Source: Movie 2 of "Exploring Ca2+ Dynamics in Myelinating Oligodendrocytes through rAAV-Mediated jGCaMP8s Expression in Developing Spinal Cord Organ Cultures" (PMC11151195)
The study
The authors build a viral vector that expresses the calcium sensor jGCaMP8s from the myelin basic protein promoter, and use it to film calcium in oligodendrocytes in primary cultures and in spinal cord slices.

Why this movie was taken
It belongs to a comparison of two calcium indicators in primary oligodendrocyte cultures from newborn Wistar rats. By the caption, Movie 1 shows virus-infected cells and Movie 2 shows cells loaded with the chemical dye Oregon Green 488 BAPTA-1 AM (4 µM, 40 min). The frames carry no label, so the dye is inferred from the caption numbering. Single grey-scale panel, widefield fluorescence, brighter when calcium rises. No drug is mentioned; cells are perfused with saline at room temperature. The methods give a field of about 680 x 680 µm and exposures of 0.5 to 2 s; no clock or scale bar is visible, and the frame interval of this file is not stated.

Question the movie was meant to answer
What calcium signals, if any, does this indicator report in cultured oligodendrocytes, and how well can cell bodies and processes be told apart?

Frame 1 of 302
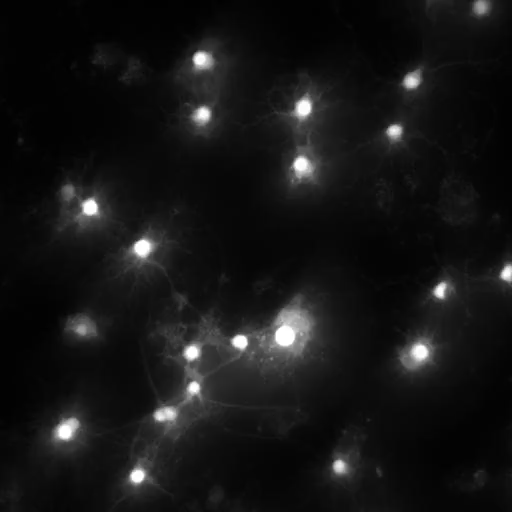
These are living oligodendrocyte-lineage cells from newborn rat, grown without axons to wrap, so they spread their branches and membrane sheets over the dish. In such cells calcium is normally kept near 100 nM by pumps and exchangers. Entry through membrane channels or release from the endoplasmic reticulum can raise it briefly, and in other work these signals are linked to process growth and myelin formation. The recording asks whether such signals arise without an applied drug, and whether the dye can resolve them in processes as well as cell bodies.

If this is the Oregon Green movie, cell esterases have trapped the dye inside, in any cell type that took it up. The cells look well loaded: compact somata shine strongly, while several extend fine radial or branching processes that are barely visible, and a lower group is joined by a process network. Thin processes hold little dye, and out-of-focus soma light veils them. One very bright soma lies within a broad, speckled expanse, perhaps a membrane sheet or an underlying flat cell. Faint granular patches elsewhere may be poorly loaded cells or debris. Brightness here mixes dye load, cell thickness and calcium, so only changes over time can reveal signalling.

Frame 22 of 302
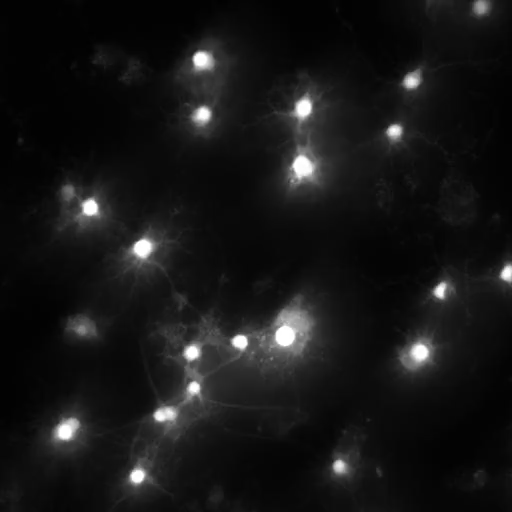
Several cells begin to raise their calcium, and the lower cell of the vertical pair at upper centre does so most strongly. Between frames 19 and 25 its soma and surrounding processes brighten together, with the soma region about a quarter brighter than at the start by frame 22. The soma looks larger because its perinuclear rim now shines as strongly as its core, not because it has swollen. More slowly, the upper cell of the upper-left pair has risen by about 13%, and one of two touching somata in the lower network starts at 21–22. The brightest soma and its sheet are fading meanwhile, so a lamp change cannot explain the rises.

In the vertical pair one connecting process brightens first, between frames 9 and 13. It appears to leave the upper soma, whose rim then rises by several per cent, while the other connecting process hardly changes. The early signal therefore probably belongs to the upper cell, starting locally by channel entry or store release through IP3 or ryanodine receptors. It precedes the lower soma by about ten frames, but the overlap of processes prevents me from saying that it passed between the cells. The dye can therefore report process signals, but soma glare makes their source hard to trace.

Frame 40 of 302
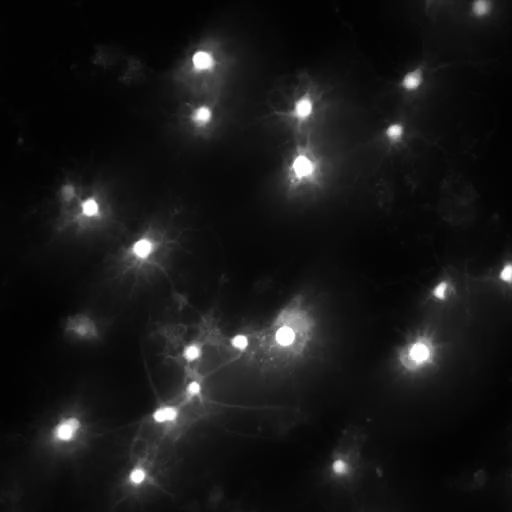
Calcium rises spread over more of the culture, but each cell keeps its own time course. The upper cell of the upper-left pair climbs to a peak at frames 33–34, about 37% above its start, and begins to fall by 40. In the lower network, two touching somata rise one after the other, the first at about 21–25 and the second at 32–35, while the processes around them brighten between about 29 and 34. The delay between touching cells could reflect a signal passed by contact or released ATP, but independent timing also fits.

The radially branched cell at lower right stays near baseline until frame 38, then its soma and short spokes rise sharply by 40. The rise is too quick for process order to be read. Such a fast, cell-wide rise probably involves store release amplifying a small trigger, although channel entry could also do it. The dimmer lobe beside this soma brightens too, but little more than the rest of the rim, so soma glare may explain it.

The lower soma of the vertical pair remains high, while its connecting processes have dimmed somewhat. Thin processes may clear calcium faster, but saturation could hide a fall in the soma. No front crosses the gaps between the separate groups.

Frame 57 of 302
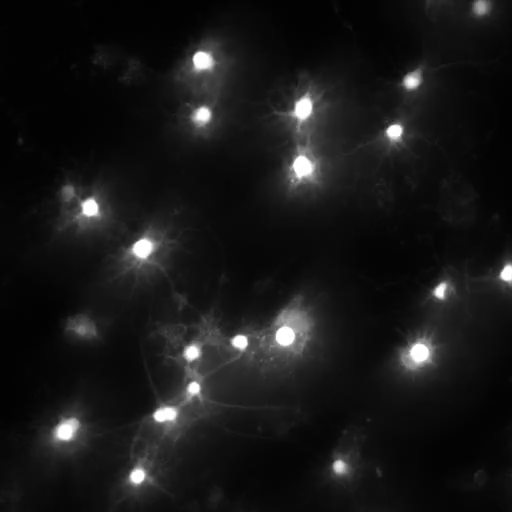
The lower cell of the upper-right pair now fires the sharpest calcium rise so far: its soma jumps by about half between frames 50 and 52, then is already easing down by 57. Its fine processes brighten with it, including a long one running toward the vertical pair. They looked slightly clearer at frame 43, but so faintly that I cannot claim a process-first start. Its partner above rises only slowly, by a few per cent.

The upper soma of the vertical pair begins a large rise at about the same time, from frame 50, and is about 25% above its start by 57, with its radial processes and connecting process brighter too. Its lower partner had risen some thirty frames earlier. Contact or released ATP could link these cells, but independent timing fits equally well. A soma at the right edge also rises, between frames 40 and 46.

The lower-right radial cell peaks at about 41–42 and has lost roughly a third of its rise by 57, so pumps and exchangers are already clearing its calcium. The lower soma of the vertical pair falls much more slowly, which probably reflects continued entry or slower clearance, although saturation could hide part of its decay.

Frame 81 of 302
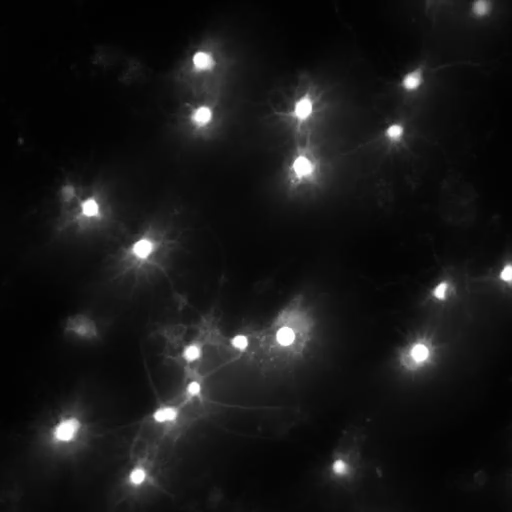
Some cells bring their calcium down while others raise it. The lower cell of the upper-right pair loses half its rise by about frame 62 and most of it by 65, against an upstroke of only three frames. That asymmetry suggests a brief burst of release or entry followed by slower removal by pumps and exchangers, with dye buffering probably stretching the tail. The lower-right radial cell is half recovered by about 68. Bleaching is an unlikely cause, because other cells brighten meanwhile.

The lower cell of the upper-left pair rises from about frame 63 and holds a plateau near a third above its start from 69 to 81, while its partner keeps declining from its earlier peak. The upper soma of the vertical pair peaks at about 61–62, then eases down. Near the end of the interval the bright cell at far lower left rises, the isolated small cell at the bottom leaves a flat baseline at about frame 75, and the upper cell of the upper-right pair gains about 10%, as does its neighbour's first slight recovery from its low point.

Rise and recovery are therefore timed cell by cell, with neighbours often moving in opposite directions.

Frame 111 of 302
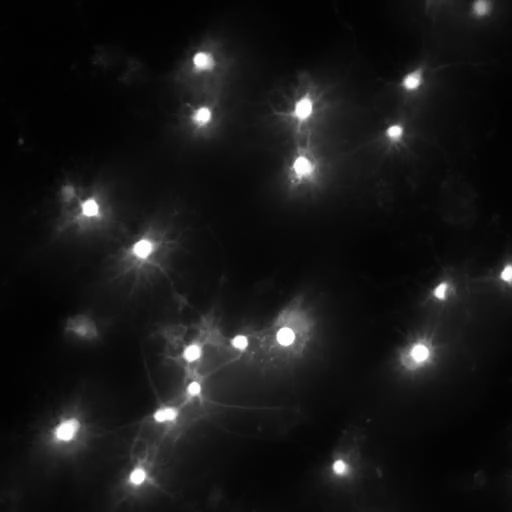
Calcium signalling moves to the lower part of the culture, and several cells fire again. The bright cell at far lower left peaks at about frame 85, together with the lowest soma of the network. That soma falls back and peaks a second time near 98–104, so its calcium oscillates. The lower cell of the upper-right pair also produces two more, smaller rises, near 86–90 and 102. The radial cell shows a slight second rise near 89, and the isolated small cell at the bottom climbs to a plateau about 25% above its start.

Repeated rises in one cell fit cycles of store release and refilling, probably supported by store-operated entry, which in cultured rat oligodendrocytes combines with store release to generate spontaneous transients in processes (PMC7438061). No blocker tests this here. Several peaks fall within a few frames of each other in separated cells, which could mean a shared influence, but other cells are falling at the same time and no front travels between them.

In the upper network two joined somata rise from about frame 95, by roughly 15% and 6%. The lower cell of the upper-left pair has lost about half its rise, and so has the lower soma of the vertical pair. The upper cell of the upper-right pair peaks near 101.

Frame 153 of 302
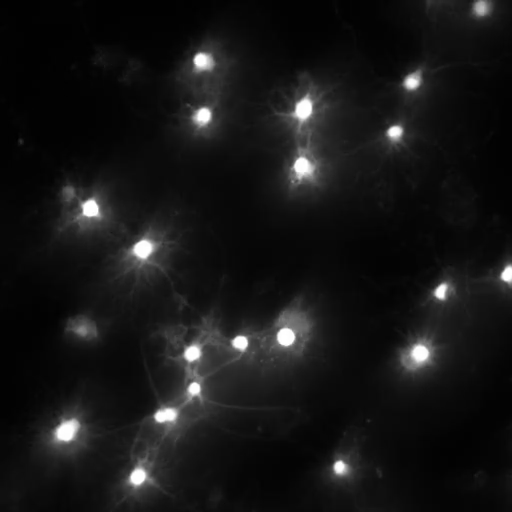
The culture now mostly recovers: calcium falls back in nearly every cell that had risen. The two joined somata in the upper network reach their peak at about frame 113, the larger rise being about 27% above its start, and then decline together. By 153 the lower soma of the vertical pair is about 11% above its starting brightness and the lower-right radial cell about 6%, down from about a third at their peaks. The upper cell of the upper-right pair has also dropped back by about 131.

The falls take tens of frames, so removal by pumps and exchangers outpaces entry only slowly. The dye's own unbinding takes milliseconds, so it cannot set this pace, although its buffering can slow clearance. Oregon Green BAPTA-1 binds calcium tightly (Kd 0.24 µM in one calibration, PMC8436763), so a modest residual elevation could keep a soma bright and mask small fluctuations.

One cell goes the other way: a dim soma at the upper-right edge starts to rise at about 145 and is about 20% up by 153. The sheet beside the brightest soma keeps the steady fade it has shown since the start, losing another 12% here. Its constant slope fits bleaching, dye loss or a slow fall in calcium better than discrete signalling.

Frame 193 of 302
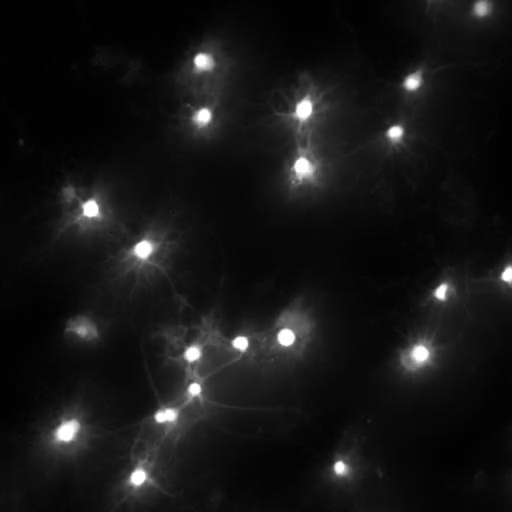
Two cells that had been nearly silent now signal while the rest recover. The dim soma at the upper-right edge peaks at about frame 155, about 30% above its start, falls within some six frames, then shows a smaller bump near 173. The faint granular patch at far left then brightens from about frame 150 to a peak at 178–182, about a quarter above its level at the start of the interval, and starts to fall again by 193. Its central, nucleus-sized core and spread-out body brighten together, so this is a living, weakly loaded, flat cell and not debris.

Large rises were more frequent early, mostly before about frame 115. The start of perfusion or illumination may have favoured them, but these late signals show that the culture can still fire.

The early responders drift down without a new abrupt rise. The lower-right radial cell is now within about 4% of its starting level and the lower soma of the vertical pair within about 11%. Their fine processes show no visible beading, retraction or swelling. Slow recovery with intact processes argues against membrane rupture or overt calcium overload, though it cannot exclude milder stress. The sheet beside the brightest soma fades by about another tenth, without a moving front.

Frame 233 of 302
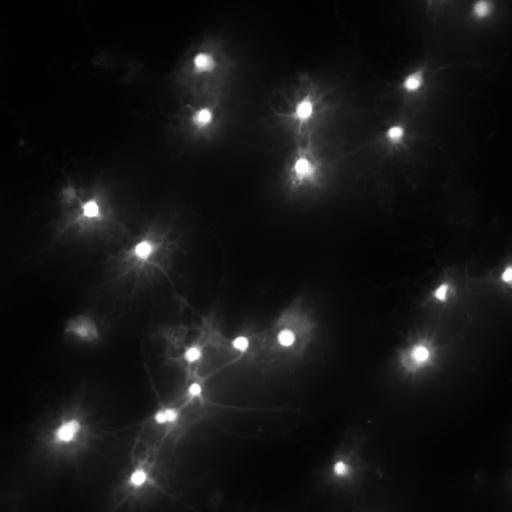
A cell that had already recovered raises its calcium again: the upper cell of the upper-right pair, quiet since about frame 131, rises between about 203 and 220 to roughly 22% above its start and stays there to 233. Its partner below hardly changes. The dim soma at the upper-right edge also climbs unevenly, to about 25% above its start. The flat cell at far left completes its fall by about 210 and then makes a second, smaller rise by about 221–231. Repeated signals in single cells, at unrelated times, fit cell-autonomous release and refilling of stores, perhaps with store-operated entry. No drug or calcium removal tests this here.

The early strong responders are close to where they began: the radial cell is about 3% above its start and the two somata of the vertical pair about 7–9%. Their calcium has therefore mostly been cleared, although bleaching may flatter the recovery and saturated cores hide part of it.

The fine processes of the lower network and the radial cell above it remain traceable and steady apart from slight dimming, so no process-only event stands out. Weak signals confined to thin branches could still be missed, because those branches hold little dye and lie under soma glare.

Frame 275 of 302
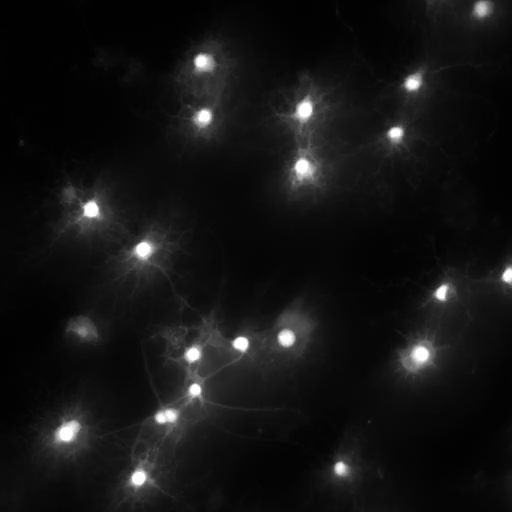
The cells enter their quietest period: after a last small peak in the dim soma at the upper-right edge near frame 245, none shows a clear new calcium rise by 275. That soma stays about a quarter above its start, the highest relative level left in the culture. The upper cell of the upper-right pair comes down from about 21% to 13% above its start, and the flat cell at far left also fades. The vertical pair and the lower-right radial cell are within about 4% of where they began. Pumps and exchangers have now cleared most of the calcium that entered the cytosol in the early rises, allowing for some bleaching.

Fine branches become crisper around many cells, and granules beside the brightest soma blur, all at frame 251. A change this sudden and global is a refresh of the video coding, so it reports neither calcium in the processes nor movement of the cells.

The dye evidently fills fine branches, so soma glare and low dye content, together with the coding of the file, limit how well their calcium can be followed. The smooth sheet around the brightest soma continues its steady fade across this step, which supports a gradual loss of dye fluorescence or of calcium in that cell.

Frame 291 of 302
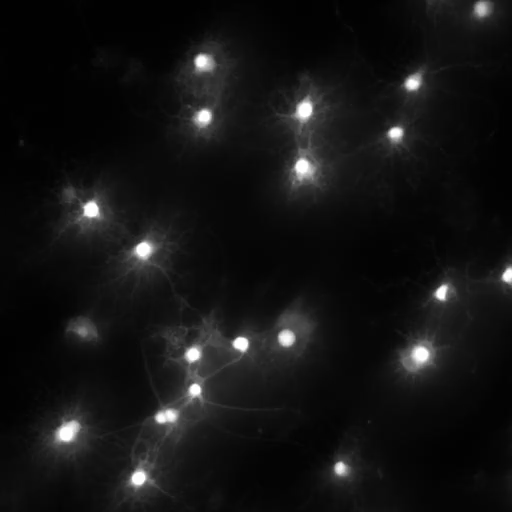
The cells stay quiet to near the end of the recording: no soma, process or sheet shows a new calcium rise between frames 275 and 291. The vertical pair and the lower-right radial cell lie within a few per cent of their starting brightness. The dim soma at the upper-right edge is the main cell still clearly raised, and the upper-right pair stays about a tenth above its start. The traceable branches of the lower network show no local flash or travelling front.

The soma beside the smooth sheet keeps dimming at the rate it has shown throughout, and its core has now dropped out of saturation. A fall in calcium could do this, but so could bleaching or dye loss.

Overall, the dye has reported asynchronous, cell-wide calcium rises in most of the cells, some of them repeated, followed by slow recovery. Fluo-4 imaging of cultured rat oligodendrocytes instead found brief transients confined to processes, with an unchanging soma (PMC7438061), so these signals are of a different, whole-cell kind, or the cells differ in type or state. The dye outlines somata well, but glare and overlap still limit assigning process signals to a cell, and saturation means that the true size of the rises is unknown.

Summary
These cultured cells, probably oligodendrocyte-lineage, keep cytosolic calcium low with pumps and exchangers. Channel entry or endoplasmic reticulum release can raise it. Most cells raised their calcium at least once: 14 of 20 measured somata brightened by 20% or more, with main peaks scattered from about frame 25 to 113. The lower soma of the vertical pair rose at 19–25, the upper cell of the upper-left pair peaked at 33–34, two touching network somata rose at 21–25 and 32–35, the lower-right radial cell at 38–42, the lower cell of the upper-right pair at 50–52, the upper soma of the vertical pair at 50–62, and the lower cell of the upper-left pair at about 63–69. Lower cells followed at 75–113. Some cells fired repeatedly.

After about 115 most cells recovered slowly, and the early responders ended within a few per cent of their start. Late signals came from a dim soma at the upper-right edge (145–155 and later), a flat, weakly loaded cell at far left (peak 178–182) and the upper cell of the upper-right pair (203–220). No wave crossed the culture. The frame interval is unknown, so real durations cannot be given.

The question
Largely answered for cell bodies. The indicator, presumably Oregon Green BAPTA-1, reports spontaneous, asynchronous, mostly cell-wide rises in most cells, with recoveries. Somata are easily recognised, but many cores are saturated, so sizes are underestimated. Processes fill with dye and brighten with their soma, yet they are dim, overlapping and veiled by glare, so small local events could be missed. In the companion jGCaMP8s movie no soma rose comparably, while one small spot rose by about a fifth and fine branches stood out better. The dye does not identify cell type, and one movie of each cannot rank the indicators.

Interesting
1. One connecting process of the vertical pair, apparently from the upper cell, brightened at 9–13, before the upper rim and about ten frames before the lower soma. Calcium may start locally. Confidence is moderate for the order, low for the mechanism or any transfer between cells. Faster confocal imaging of sparsely labelled cells, with channel or IP3-receptor block, would test it.

2. Main peaks were concentrated before about frame 115, with fewer late signals. Illumination or the start of perfusion may have favoured the early ones. Confidence in a trigger is low. Varying the light dose, adding a dark period before recording and repeating across cultures would separate these.

3. The brightest soma and its sheet faded steadily from the first frames, the sheet by more than half, without any rise. This could be dye extrusion, bleaching, a different cell type or a real fall in calcium. Confidence is high for the fading, low for the cause. A calcium-insensitive co-dye, blocking anion transporters with probenecid, and staining afterwards for myelin basic protein and astrocyte markers would help decide.

